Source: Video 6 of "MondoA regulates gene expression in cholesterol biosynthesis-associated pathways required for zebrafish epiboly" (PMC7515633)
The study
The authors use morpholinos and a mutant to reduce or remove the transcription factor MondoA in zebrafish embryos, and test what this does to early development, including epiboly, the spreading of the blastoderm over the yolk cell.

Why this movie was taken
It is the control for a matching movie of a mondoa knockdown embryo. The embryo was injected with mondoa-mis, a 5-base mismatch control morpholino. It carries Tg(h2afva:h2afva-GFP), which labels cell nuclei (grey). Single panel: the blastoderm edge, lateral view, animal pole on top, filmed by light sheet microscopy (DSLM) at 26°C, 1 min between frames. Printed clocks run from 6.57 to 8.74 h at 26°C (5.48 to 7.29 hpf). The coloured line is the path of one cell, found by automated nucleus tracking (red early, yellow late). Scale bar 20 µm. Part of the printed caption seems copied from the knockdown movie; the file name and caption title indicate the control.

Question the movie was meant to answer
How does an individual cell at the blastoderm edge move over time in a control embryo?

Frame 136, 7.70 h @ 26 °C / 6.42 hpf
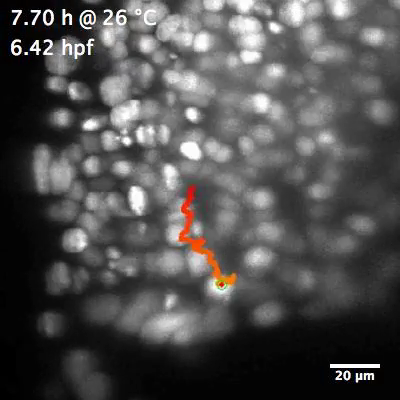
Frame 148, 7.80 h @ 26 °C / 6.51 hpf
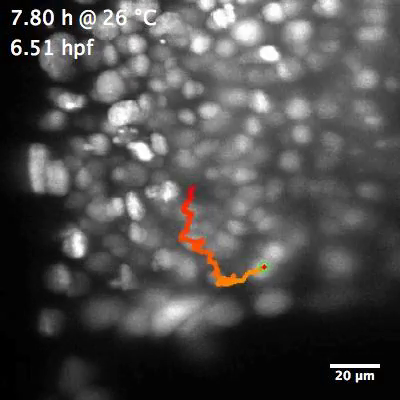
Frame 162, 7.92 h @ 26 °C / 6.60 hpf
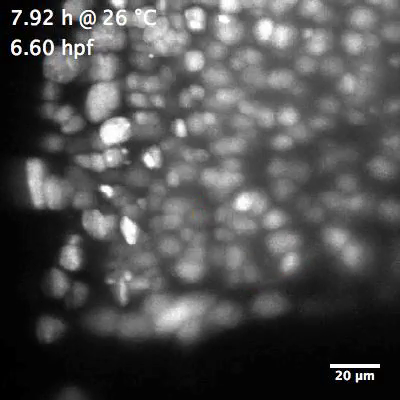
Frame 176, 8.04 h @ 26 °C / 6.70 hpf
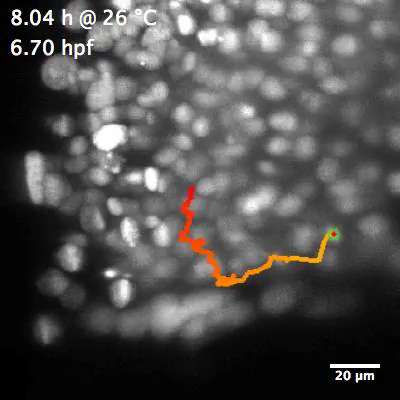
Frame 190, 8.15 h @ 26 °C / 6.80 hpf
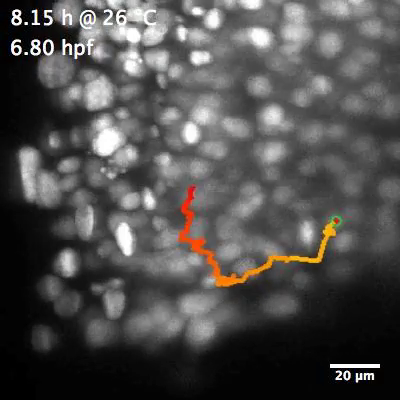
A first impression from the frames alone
The outermost nuclei almost stop descending at about 7.7 h, when the deep counterflow begins, while nuclei beneath and near the margin keep moving vegetally. Seen by eye in the contact sheets: the large surface nuclei descend roughly 25 µm from 6.57 to 7.70 h, then stay within a few micrometres of the same level until 8.74 h. Over the last 25 min or so, compact nuclei near the margin descend about 20 µm, and cover nuclei nearer the rod also move farther than it does. Established: epiboly is known to slow around germ-ring and shield formation. Inference: the enveloping layer may be held, or stretching strongly toward the margin, while deep epiblast slides beneath it, making a third sliding interface besides epiblast/hypoblast. The coincidence with internalization may be causal or chance. Some of my earlier notes grouped all outer nuclei together and would have hidden this.

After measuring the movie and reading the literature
Surface nuclei pause, then most resume descending
In one control zebrafish embryo, four nuclei followed along the outer profile of the blastoderm nearly stopped moving towards the yolk for about 15 minutes; three then descended again and one, farther from the edge, hardly moved, which may be the known pause in epiboly but could partly be a shift of the whole embryo that was not corrected.

Three tests this claim needs could not be made: marking the enveloping layer, measuring in 3D, and removing embryo motion. I tried to place this movie inside the whole-embryo Video 2 to correct for motion and failed. What follows is lab-frame motion in one embryo.

The late rod is the outer nucleus of the early pair, followed until it dims after frame 225. It descends about 26 µm by frame 141 and about 5 µm after, stopping nearer 7.9 h than 7.7 h. Its partner does not merge with it but ends 17-20 µm lower, with some doubt about identity at frames 224-244.

The first reader thought that nuclei near the margin kept moving. Of four profile nuclei followed, all four almost stop in frames 161-189; then three descend 17-24 µm and one, the rod, does not. The two near the margin stopped about 15 minutes earlier than the pair, so the stall is not one common event. Patch tracking near the margin shows slower motion rather than a stop (0.27-0.37 µm/min).

One band inward, cells away from the margin still move at about 0.6 µm/min when the outermost band is near zero; three of three inner tracks beat the one outermost track. Near the margin no such difference exists, and a smaller one is present before the stop.

The stage agrees with the known pause of epiboly at germ ring and shield, and pulling from the margin could explain why the more animal nucleus lags. But Video 2 is poor support: its control margin slows without stopping, it recovers later than these nuclei do, most of the slowing goes when measured from the apex, and the left profile shows no arrest. The apex there rises about 22 µm in this hour while a gel speck stays still. If that is this embryo, the rod is still descending relative to the animal pole. A rigid rise could not make inner and outer cells differ, although rotation or shape change could.

Seen: the stall, the partial recovery and a local depth difference. Untested: layer identity, stretch, sliding and any link to internalization. The paper's text that I read and Figure 3 supplement 1 and Figure 4 supplement 1 do not report it; main Figure 3 was not opened. I rate it as probably a known pause mixed with embryo motion.

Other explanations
1. Frame of reference and viewing (about 40%, and compatible with the first): the same-clock control embryo's apex rises 13 px (about 22 µm) over 7.46-8.46 h while a gel speck moves less than 1 px. If Video 6 shares that embryo and a fixed frame, E1 keeps descending at about 0.4-0.5 µm/min relative to the apex. For: E1 turns edge-on and fades. Against: sharing is unproven (registration 0.24-0.35, inconsistent), and a rigid rise should also slow inner cells and cannot make a depth difference. Rotation or change of embryo shape could.
2. Enveloping layer held by internalization, deep epiblast sliding beneath (about 10%): for, the depth difference at y 80-240; against, 3 of 4 profile nuclei resume while internalization continues, no depth difference near the margin, a difference exists before the stop, no causal test.
3. Rod is a replacement nucleus (about 5%): continuous to about frame 240; afterwards a faint rod at the same place. E2 is also uncertain over frames 224-244.

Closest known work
PMC13139408 (opened, passages), nearest: states the pause with the EVL margin steady at 50% and margin-driven pulling. Same: stage and resumption. Left as new: only that inner nuclei at y 80-240 move faster than the outermost ones during the stall, in one movie.
PMC3008747 (opened, passages): EVL and deep-layer margins move together in controls, separate after cofilin loss; margins, not local speed by depth.
PMC3744077 (opened, passages): 3D deep-cell tracks to 50% epiboly; ends before this window.
PMC5364273 (not opened, search opening only): EVL expansion coordinates tissues in doming; earlier stage.
Absence of a closer paper in 8 searches is weak evidence.

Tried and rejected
Adaptive template tracking of the pair drifted and was replaced by anchored centroids, which are constrained to within 7 px of hand-set positions in a check and so are not independent of the eye. Registration of Video 6 in Video 2 failed twice. First Video 2 kymograph covered the wrong hours, redone. Yolk outline could not separate whole-embryo rise from elongation.

